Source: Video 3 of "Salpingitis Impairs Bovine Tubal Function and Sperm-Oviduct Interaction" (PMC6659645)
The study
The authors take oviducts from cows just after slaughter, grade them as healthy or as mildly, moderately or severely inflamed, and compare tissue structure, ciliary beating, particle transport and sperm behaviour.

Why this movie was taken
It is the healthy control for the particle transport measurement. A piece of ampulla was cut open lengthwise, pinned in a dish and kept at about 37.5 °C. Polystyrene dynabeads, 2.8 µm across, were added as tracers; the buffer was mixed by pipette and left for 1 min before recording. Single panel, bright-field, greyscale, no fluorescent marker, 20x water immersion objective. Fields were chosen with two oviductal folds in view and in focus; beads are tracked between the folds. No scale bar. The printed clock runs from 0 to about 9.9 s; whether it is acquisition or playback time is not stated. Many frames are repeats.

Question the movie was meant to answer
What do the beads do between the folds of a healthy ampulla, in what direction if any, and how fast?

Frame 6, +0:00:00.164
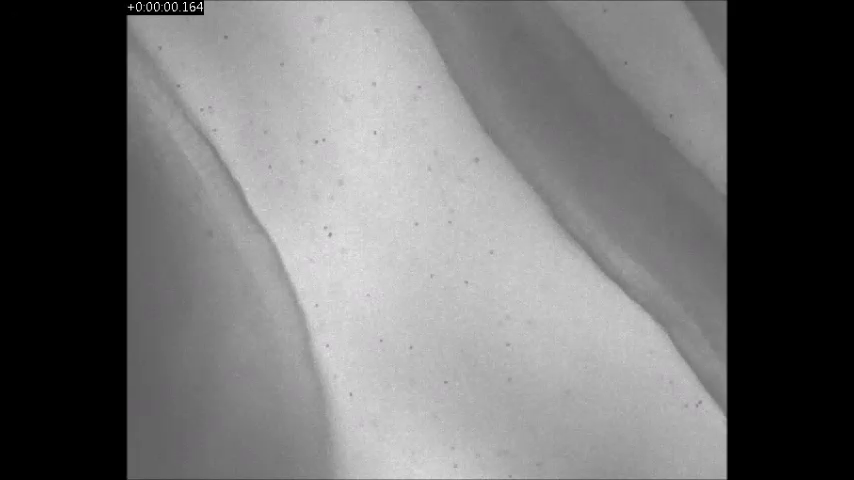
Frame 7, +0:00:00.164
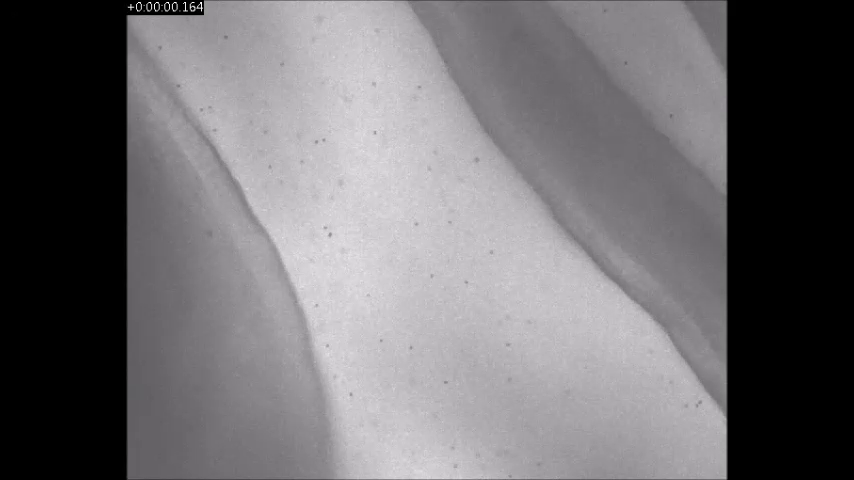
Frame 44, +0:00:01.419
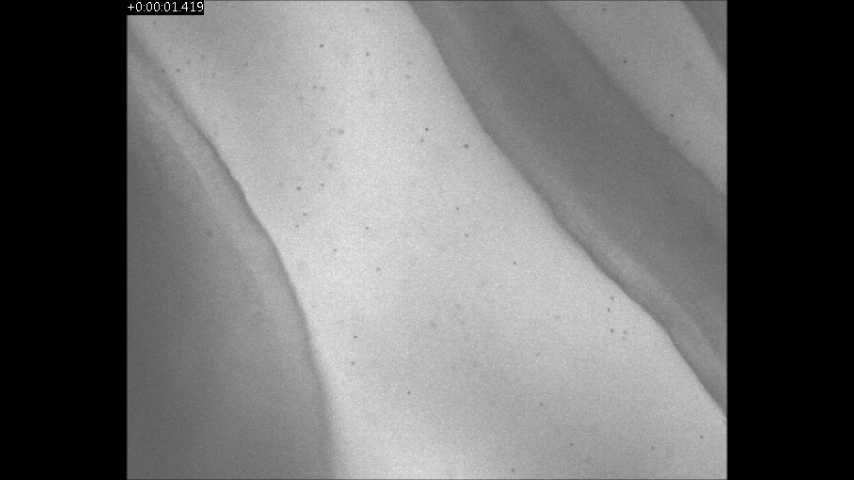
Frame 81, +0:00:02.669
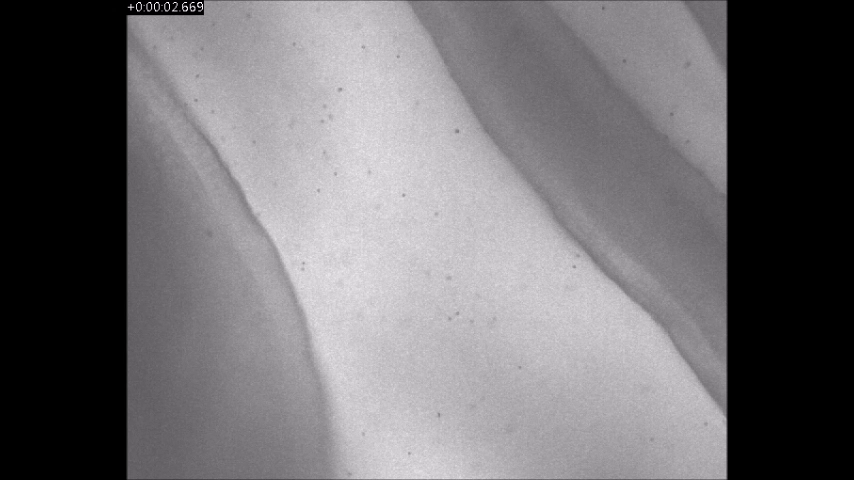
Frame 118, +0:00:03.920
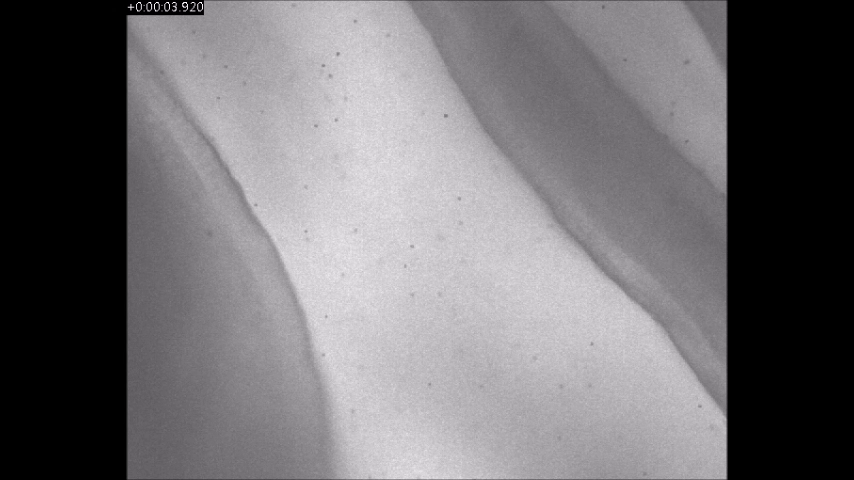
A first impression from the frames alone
Fluid slows as the groove narrows, so some of it probably leaves the imaged plane. Seen: the visible groove narrows by very roughly 40% in the flow direction, yet beads slow along it. Along the opposite fold they slow several-fold, and later beads repeat this; some mid-groove beads also seem slower downstream. Established: water is incompressible, so a narrowing channel of constant depth with steady flow should speed up. Inference: fluid must spread into a deeper space, rise toward the open bath or turn back at another depth. The notes put the slowing down mainly to weaker ciliary drive, but weak drive alone does not conserve volume. A recirculating cell over the opened groove would mean that the in-plane bead speed misses part of the transport. Depth was not measured, so a groove that simply deepens remains the main alternative.

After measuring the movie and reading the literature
Oviduct fluid leaves the imaged plane while slowing
In one field of an opened healthy cow oviduct, the flow measured in a single focal plane between two folds loses about 60% of its in-plane volume rate as the groove narrows, so fluid probably moves up or down out of the plane used to score transport speed; where it goes was not measured.

What could not be tested comes first: groove depth, a focal stack, the up or down sense of the motion, and a covered or intact tube. So the fate of the missing fluid is inference, and everything here concerns one field of one animal.

Cilia on the oviduct folds push fluid along the grooves between them, and this study scores that transport from beads in one focal plane. The first reader saw beads slow as the groove narrows, the reverse of a closed channel of fixed depth.

The observation holds. I tracked 420 beads, 99% of tracked points moving up the image in steady flow, after removing repeated frames. The groove narrows by about 27%. Speed beside the right fold falls about eightfold; beside the left it first rises, then falls. The wall-to-wall planar flux drops at 10 of 10 steps, 63% in all. Threshold choice does not matter, and a synthetic volume-conserving flow returns a flat line. Not every bead slows: 164 of 243 long tracks do, and most mid-groove beads in the lower two thirds do not.

Three further measurements point to vertical motion. About 77 of 100 tracks in the right and lower middle go blurred, sharp, blurred, but only about a third do in the top left and top centre. The rate of passage through focus differs fivefold by region, so settling alone is not enough. At equal position, speed depends on the stage of focal passage in 7 of 7 regions, positively on the right and top centre, negatively on the left. A synthetic copy without depth shear shows no such effect, though it is too smooth at the left jet and right wall to be a strict null there. Out-of-plane flow in this field is likely (0.88).

Its cause is open. The folds change sharpness in opposite ways along the field, so a tilting or deepening groove is the simplest account (0.55, untested). A roll or recirculating cell fits the opposite signs (0.2), but no return stream was seen and defocus gave no direction. Weaker ciliary drive may set where flow slows but cannot remove volume.

The inflamed movie was too sparse to score, so nothing is claimed about health or disease. The paper plots only mean speed and its variation. The nearest opened study measures a single in-plane speed in the same preparation. That ciliary flow is three-dimensional is expected; what is left is a practical caution that bead speed in one plane depends on where it is sampled (track CV 42%).

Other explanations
A. Groove deepens or tilts, smooth stream with no turning back. For: opposite changes in edge sharpness on the two folds. Against: nothing measured, but depth was never measured. 0.55; one form of the best explanation.
B. Roll, helix or recirculating cell. For: depth-speed signal of opposite sign in right and left regions; divergence positive at lower left, negative elsewhere. Against: opposed depth shear at two tilted walls gives the same signs, and 99% of tracked points move one way, although a return flow at another depth would not be seen. 0.2.
C. Weaker ciliary drive downstream. For: 8-fold fall along the right fold. It can set where flow slows but cannot remove volume, so it adds to A or B. Cilia were not resolved; untested.
D. Bead settling. For: the authors mix to limit settling, and a Stokes estimate is about 2 um/s (formula plus assumed density). It may contribute to focus crossing. Against as sole cause: 5-fold regional spread, and uniform settling does not reduce planar fluid flux. 0.03.
E. Depth sampling: beads seen downstream lie in slower layers. For: depth-dependent speed is real. Against: selecting only sharp beads (threshold 10) gives the same curve. Cannot be fully excluded without a stack. 0.07 as sole cause.
F. Drift, repeated frames or tracking. Against: checks. About 0.01.

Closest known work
NEAREST OPENED: PMC4832340 (passages). Same: opened bovine ampulla, 2.8 um beads, one-directional flow (control 127 um/s, toward the uterus). Differs: passages read treat transport as one in-plane speed. Left as new: a planar flux budget showing loss along one groove, with depth-dependent bead speed.
PMC5510807 (opened at search terms): beads along airway ciliated edges, straight paths kept on purpose, two-dimensional model.
PMC4538602 (opened): depth-resolved ciliary beat mapping in mouse oviduct; cites OCT particle tracking of cilia-driven flow in Xenopus (not opened) and proposes it for oviduct.
PMC5678121 (opened at search terms, no match; abstract): OCT particle tracking over ciliated Xenopus skin.
PMC12779159 (abstract only): three-dimensional model of ciliary transport and mixing.
PMC13128679 (abstract only): oocytes moved against fluid flow in mouse oviduct in vivo.

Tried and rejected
Vertical direction from defocus appearance: no clear ring difference (right-mid p=0.98, n=27; lower-mid 0.43, n=20; centre lower 0.15, n=8; right wall 0.04, n=9, uncorrected; left jet and top centre only 4 tracks each). Uniform settling as sole cause: rejected by regional passage rates. Detection threshold: no effect. Curved speed field faking the depth signal: a cubic position model keeps it and the synthetic copy lacks it, but that copy is too smooth at the left jet and right wall. Flux budget in the inflamed movie: too few tracks. Absolute speeds not claimed: movie scale is not given and the clock may not be acquisition time. Not run: flux with shifted wall lines; a non-crossing control for the focus-peak score.

